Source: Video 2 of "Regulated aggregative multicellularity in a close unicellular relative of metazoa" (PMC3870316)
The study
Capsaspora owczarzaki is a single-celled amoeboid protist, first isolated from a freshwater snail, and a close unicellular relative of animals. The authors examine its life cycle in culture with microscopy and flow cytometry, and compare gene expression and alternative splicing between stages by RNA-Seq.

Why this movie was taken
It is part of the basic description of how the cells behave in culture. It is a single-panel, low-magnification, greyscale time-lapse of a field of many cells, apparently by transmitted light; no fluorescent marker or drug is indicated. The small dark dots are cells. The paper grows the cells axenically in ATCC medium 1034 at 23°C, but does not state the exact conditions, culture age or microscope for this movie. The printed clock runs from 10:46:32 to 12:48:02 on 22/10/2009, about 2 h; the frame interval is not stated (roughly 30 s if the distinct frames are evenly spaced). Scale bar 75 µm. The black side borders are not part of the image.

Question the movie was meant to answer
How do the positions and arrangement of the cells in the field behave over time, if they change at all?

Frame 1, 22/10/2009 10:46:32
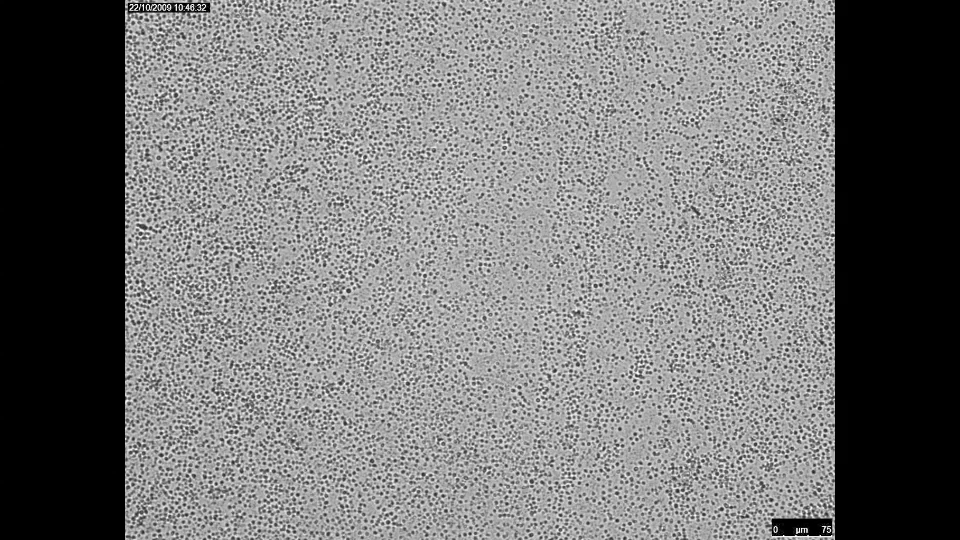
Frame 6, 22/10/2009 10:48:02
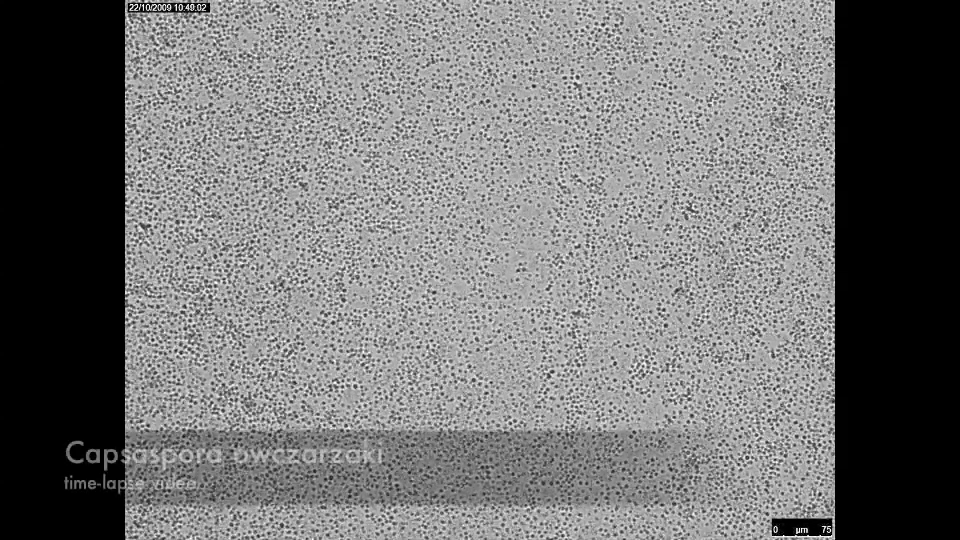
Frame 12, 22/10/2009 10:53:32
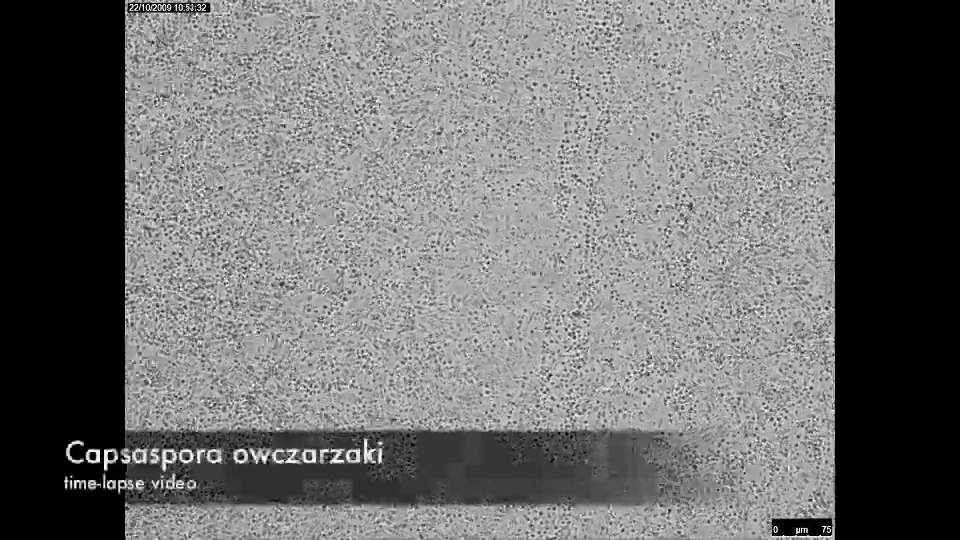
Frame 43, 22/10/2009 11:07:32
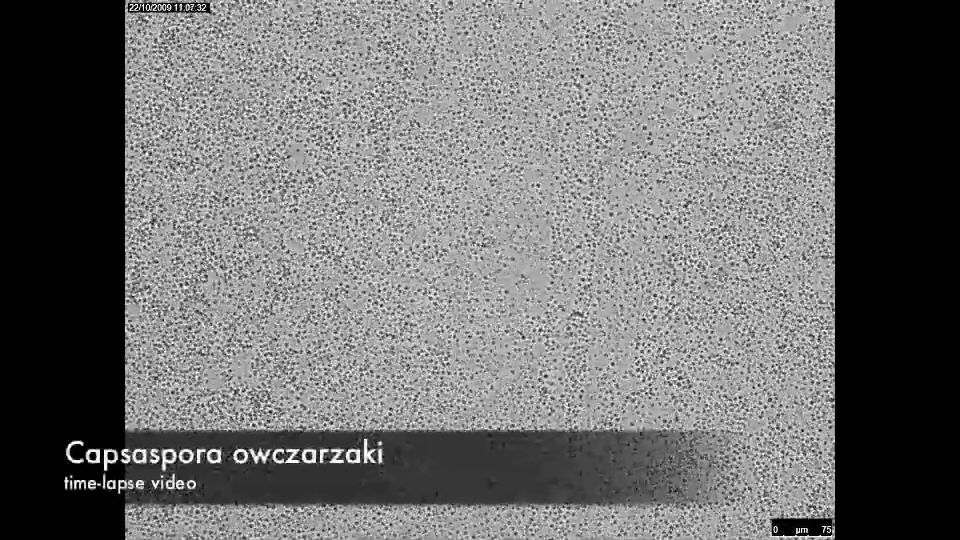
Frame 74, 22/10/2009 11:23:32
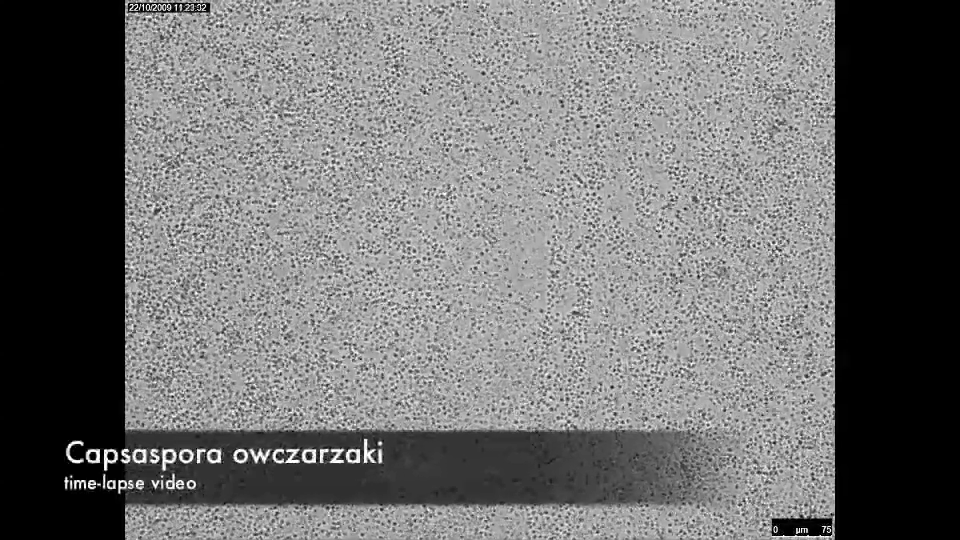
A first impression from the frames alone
About an hour of crowding without aggregation, then a fairly abrupt onset. Seen: cells touch and exchange neighbours from the start, yet patchiness stays flat until about 11:46, then rises and yields foci within about 20 minutes. Contact and density alone are therefore not sufficient. Inference: a slow variable crosses a threshold, such as an accumulating secreted cue, depletion of a nutrient, a switch in adhesiveness, or recovery after plating. The cited work reports lipid-induced aggregation within seconds, so the machinery can act fast and the delay probably lies upstream of it.

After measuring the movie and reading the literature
A quiet hour before crowded amoebae visibly cluster
In one film, crowded patches in a layer of Capsaspora amoebae come and go for about 55 minutes and then begin to last and grow into clusters, a smooth change whose cause the film cannot show.

What cannot be said comes first. This is one film of one field with an unknown start, so no cause of the delay is tested. The onset is not abrupt, contacts between cells are not resolved, and a link between density and onset did not survive controls.

What is seen is a real quiet period. Patchiness is flat from about 5 to 55 minutes, and two measures first depart for good at 56 minutes, about 11:42. Dark foci go from 4-9 to 60 by 89 minutes. Sampled drift, the overlay and the codec refreshes do not explain it. Weak patterns, below about 15% of the later strength, would be missed.

The strongest evidence concerns the fate of crowded patches. Following the 35 darkest patches forward for 28 minutes, 1 of 35 deepened from minute 6 and 1 of 35 from minute 12; over all windows ending before onset it was 11 of 140. From minute 62 it was 26 of 35. In between the fraction climbs steadily. So crowding of the same starting depth first dissolves and later grows, while detected cell number does not rise. This argues against steady growth from the start and partly supports the reader's view that something changes with time. Rare nucleation at constant conditions is still possible, and the exponential fit needs no breakpoint.

The change is smooth: a curve rising over some 15 minutes, or a gradual start near 47 minutes, beats a sharp break. Different blocks start between 52 and 111 minutes, and 2 of 28 do not start.

Denser columns do start earlier (rho -0.83, n=10), but density runs left to right, and block-level correlation vanishes when each block is judged on its own scale (-0.17) or corrected for brightness (-0.03). Something differs across the field; the film does not say what.

Video 3 is already clustered when it begins and cannot test a delay. The source paper uses the film to show active aggregation; Figures 3, 4 and 4 supplement 1 contain no onset kinetics. The nearest paper, PMC13171883, shows lipid-induced aggregation within seconds without new protein, so the machinery can be fast. A density-dependent, perhaps secreted, signal is known for motility, but linking it to this delay is inference.

Verdict: the delay is real in this film, its end is gradual, and secreted cue, nutrient, adhesion and recovery from handling remain equally untested.

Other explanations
(1) Constant conditions throughout, with slow growth from below the detection floor or rare nucleation and pile-up: about 20%. For: an exponential fits best with no breakpoint, patterns under about 15% amplitude are invisible, onset is scattered. Against: strong visible patches did not grow early (2/70 from 6 and 12 min) but did later (26/35). Nucleation needing a rare pile-up survives this better than steady growth.
(2) Recovery from handling, cooling, medium change or stage warming before filming: about 15% as a stand-alone account; it may also be the cause behind the best explanation. For: plating and induction times are unstated; other groups let cells settle 1-2 h. Nothing in the film tests it.
(3) Refocus, keyframe or overlay artefact: about 3%. Against: no drift or step at onset, and clusters are plainly visible later.
(4) Settling of suspended cells to a density threshold: about 2%; no rise in detected count, although stacked cells could be missed.
(5) Sudden field-wide switch: not favoured by the smooth rise and the 52-111 min block spread.

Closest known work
NEAREST: PMC13171883 (passages opened). Same organism: aggregation within seconds of serum or lipid, without new protein synthesis, by filopodia retraction; earlier work cited there as initiation within three minutes and coalescence over hours. Cells were starved in serum-free medium and settled 2 h. Differs: known inducer added, no spontaneous delay described in passages read. It confirms the first reader's 'seconds'. Left as new: the time course of an unprompted delay, with the change in patch fate, in one existing film.
PMC12422584 (passages opened): Capsaspora chemokinesis depends on density, not contact, and may involve a secreted soluble factor. A precedent for an accumulating cue, but for motility, not clustering.
PMC9170242 (passages opened): unshaken cells on low-adherence wells coalesce over 2-3 days; calcium-dependent adhesion; no onset timing in passages read.
PMC10959527 (passages opened): Hippo kinases and packing in aggregates; not onset.
PMC13366479 (passages opened): Ministeria vibrans aggregates with reproducible kinetics, clusters of dozens within 24 h.
PMC3870315 (passages opened): commentary; no kinetics in passages read.
The primary paper on serum-induced aggregation was not retrieved, so a published delay there cannot be excluded.

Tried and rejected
Density sets onset time: kept in a first draft, dropped after controls (own-scale block rho -0.17, brightness-controlled -0.03). The column result survives circular shifting (1 of 20, the observed one), leave-one-out (-0.77 to -0.93) and own-scale onset (-0.77), but density and position run together; a stricter block threshold gave -0.29 (n.s.) without never-onset blocks and -0.47 with them. Low-threshold cell detection saturated at regular spacing, so its density result (-0.02) is void. Count-based Fano and voids missed even late clusters, so their flatness is no evidence. First patchiness measure included the black border; redone (then 9). Fall in cell-scale correlation (0.50 to 0.26) as faster crawling: confounded with stacking and codec blur. Early correlation with the 80-min pattern (0.13-0.26 at 0-40 min; null within 0.07) as prefigured foci: confounded with fixed structure and marks. Backward-traced foci alone: selection bias, so replaced by forward tracking.

